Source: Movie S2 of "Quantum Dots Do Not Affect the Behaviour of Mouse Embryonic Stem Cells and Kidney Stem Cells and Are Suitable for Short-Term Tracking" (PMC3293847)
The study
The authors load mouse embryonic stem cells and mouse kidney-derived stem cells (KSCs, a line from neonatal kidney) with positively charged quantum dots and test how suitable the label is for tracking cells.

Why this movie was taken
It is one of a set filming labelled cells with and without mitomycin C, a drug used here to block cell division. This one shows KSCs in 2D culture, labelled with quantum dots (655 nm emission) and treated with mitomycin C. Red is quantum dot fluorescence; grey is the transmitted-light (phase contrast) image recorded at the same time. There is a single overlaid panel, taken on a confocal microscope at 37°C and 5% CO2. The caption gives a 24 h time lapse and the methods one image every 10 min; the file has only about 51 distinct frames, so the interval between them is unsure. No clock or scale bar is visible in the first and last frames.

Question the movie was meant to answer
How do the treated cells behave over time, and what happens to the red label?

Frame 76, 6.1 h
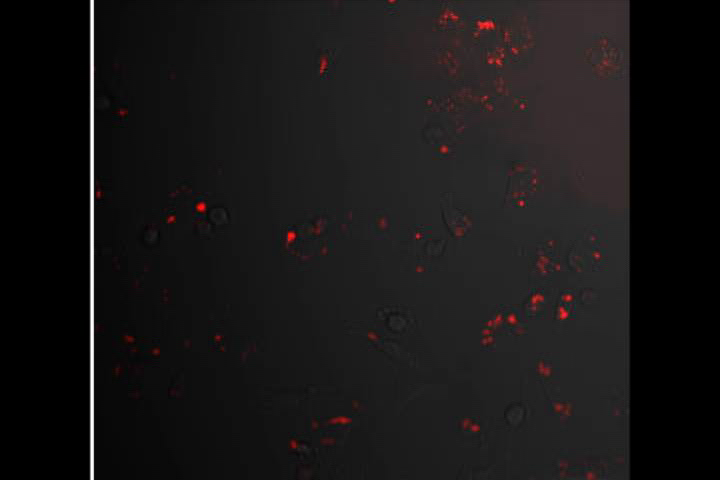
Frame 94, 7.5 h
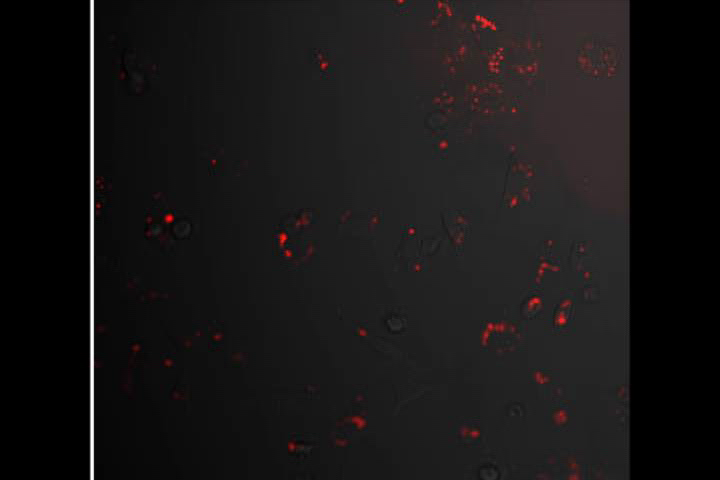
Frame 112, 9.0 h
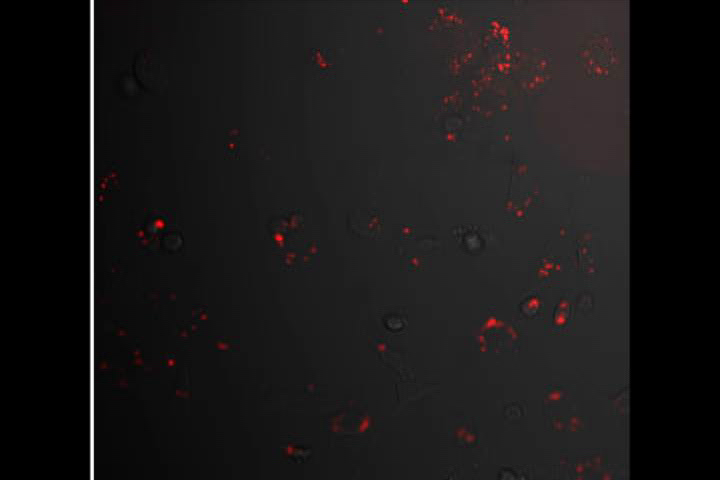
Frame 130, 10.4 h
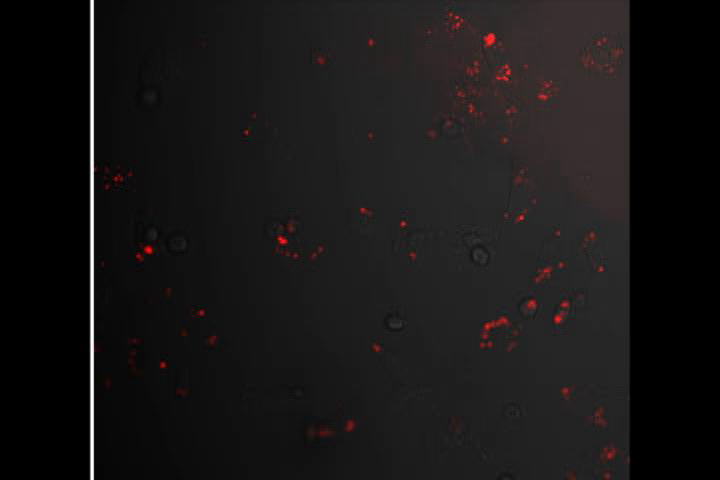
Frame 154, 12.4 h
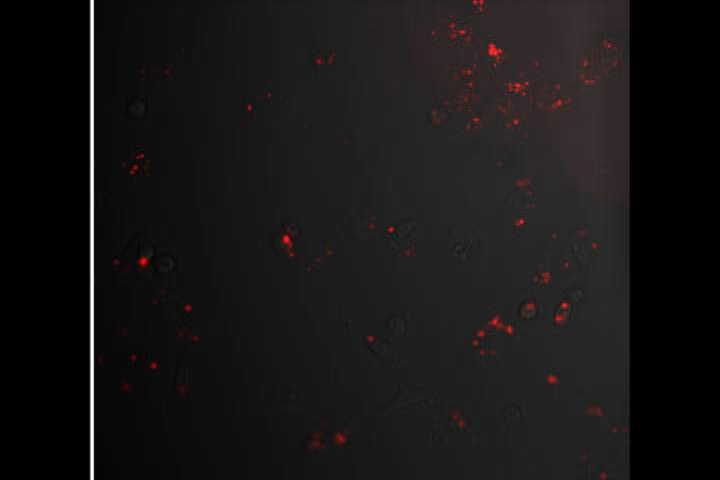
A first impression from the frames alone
Two neighbouring rounded cells lose label side by side without moving, dividing or rupturing. Seen: both are compact by about 6.8 h, hardly move afterwards, and fade gradually to nearly nothing and to about a quarter, while the nearby ring stays bright until late. Their phase contrast stays crisp for about 17 h, far longer than in the bumpy cells before they paled, so this looks like a separate cell state. Inference: their proximity and similar fate could mean sister cells or a shared local condition. Loss could reflect export, quenching or chemical degradation of dots in acidic or oxidising compartments, or vesicles rising out of the optical section. This is the clearest exception to retention when no division is seen.

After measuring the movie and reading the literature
Two balled-up cells lose their dot glow
In one drug-treated kidney stem cell culture, two cells that had rounded up and stopped moving slowly lost most of their visible quantum dot glow without dividing, while nearby cells kept most of theirs; why is not known.

The claim of true label loss needs z-stacks, and the claim of death needs a viability dye; neither exists for this movie. What follows is what one confocal plane shows for two cells, two of the two named, in one movie.

The observation holds. Movie S2 has 51 real images. Two neighbouring kidney stem cells round up, stay almost still, and their red quantum dot signal falls while their outlines persist. Cell A ends at 3% of its plateau and B at 30%; without a threshold these become 11% and 38%. The nearby ring-labelled cell keeps 70% and the field 83%. A third labelled cell just above keeps 88-94%, so bleaching or laser drift cannot be the main cause. Neither cell divides or visibly bursts. B stays oblong well after A is round.

The 'shared cause' idea is not supported. Half-loss comes at about 12.8 h in A and 18.2 h in B, and step changes are uncorrelated (r = 0.08). The cells are separate at the start, and A comes away from beside the ring cell. Birth as sisters before filming is untested.

Focus is the serious rival. A cell low in the field shows defocus: its spot dims, broadens and partly recovers. A dims about sevenfold in peak and ends no broader, though it widens slightly late. B is less clean: its spots merge into a broad smear, later narrowing without recovering. True loss is therefore more likely for A than for B. Dying cells whose dots leak, disperse or are quenched is my inference from shape and stillness; the mechanism is untested.

No other movie repeats it (0 of 3). In Movie S4, seven of the eight brightest stationary objects hold at least 90% of their red, and one holds 60%, but only some are clearly cells. With the red spots in killed kidney cells in Fig 8, this argues against death alone removing dots. S1 and S3 offered no usable test.

The source paper does not report the fading; its caption says all cells remain labelled, which A, by this plane, contradicts. Fig 4C would tolerate a few such cells. Figs 4, 5, 8 and S1 were opened. Loss of the same dots without division is already published for mouse embryonic stem cells (PMC2876065), and quenching in late endosomes is known (PMC4848929). What remains new is a time course in two single cells, mainly a caution against the caption.

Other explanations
1. Vesicles leave the optical section. For: single plane, B's broadening, a cell low in the same field visibly defocuses. Against: A ends no broader, phase edges persist, no recovery, fade continues long after A is round. About 0.3.
2. Active export by living cells. For: excretion reported in ESCs (PMC2876065). Against: cells immobile, no red seen leaving (dilute dots would be invisible), low dot level in bulk 48 h medium in Fig 5, which could not detect two cells' worth. About 0.07.
3. Bleaching, laser drift or codec. Against: neighbour flat; S4 objects mostly flat, although equal settings in S4 are assumed. About 0.03.
4. Sister cells or a shared local cue (a claim about cause, separate from 1-3). Not supported: separate at frame 1, A comes away from beside the ring cell, half-loss differs by about 5 h, step changes r = 0.08. Birth as sisters before filming is untested.

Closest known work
Nearest: PMC2876065 (opened at keyword passages). Same 655 nm dots; mitomycin-treated mouse ESCs drop from 97% to 27% positive in 72 h, attributed to degradation or excretion; mitomycin-treated MEFs keep label (94% to 90%). Same: loss without division. Different: population counts of ESCs. What is left as new: the time course in two single rounded KSCs.
PMC4848929 (opened): late or acidic endosomal surroundings quench dots and shorten lifetime; a possible mechanism only.
PMC6107939 (opened): label loss in equine cells due to division.
PMC2186355 (opened): dot-labelled MSCs with some late apoptosis; passages read do not describe fading of dying cells.
PMC12348891 (abstract only): clearance from macrophages.

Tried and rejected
Tested: field-wide fade, shared stepwise cue, defocus signature (half-maximum area, with a defocusing cell as positive control), empty-region noise. Discarded: automatic phase-ring radius, which flipped between edges. The automatic stationary-object list also picks up moving cells lost by the tracker and, in S4, drawn yellow arrows, so its zeros were not counted as loss; an apparent S1 fade at (461,74) was such a case. Went against my reading: B's broadening, A's late slight broadening, flicker correlation, S4 retention, Fig 8 red spots in killed KSCs. Searches on dot loss in dying cells gave no matching report.

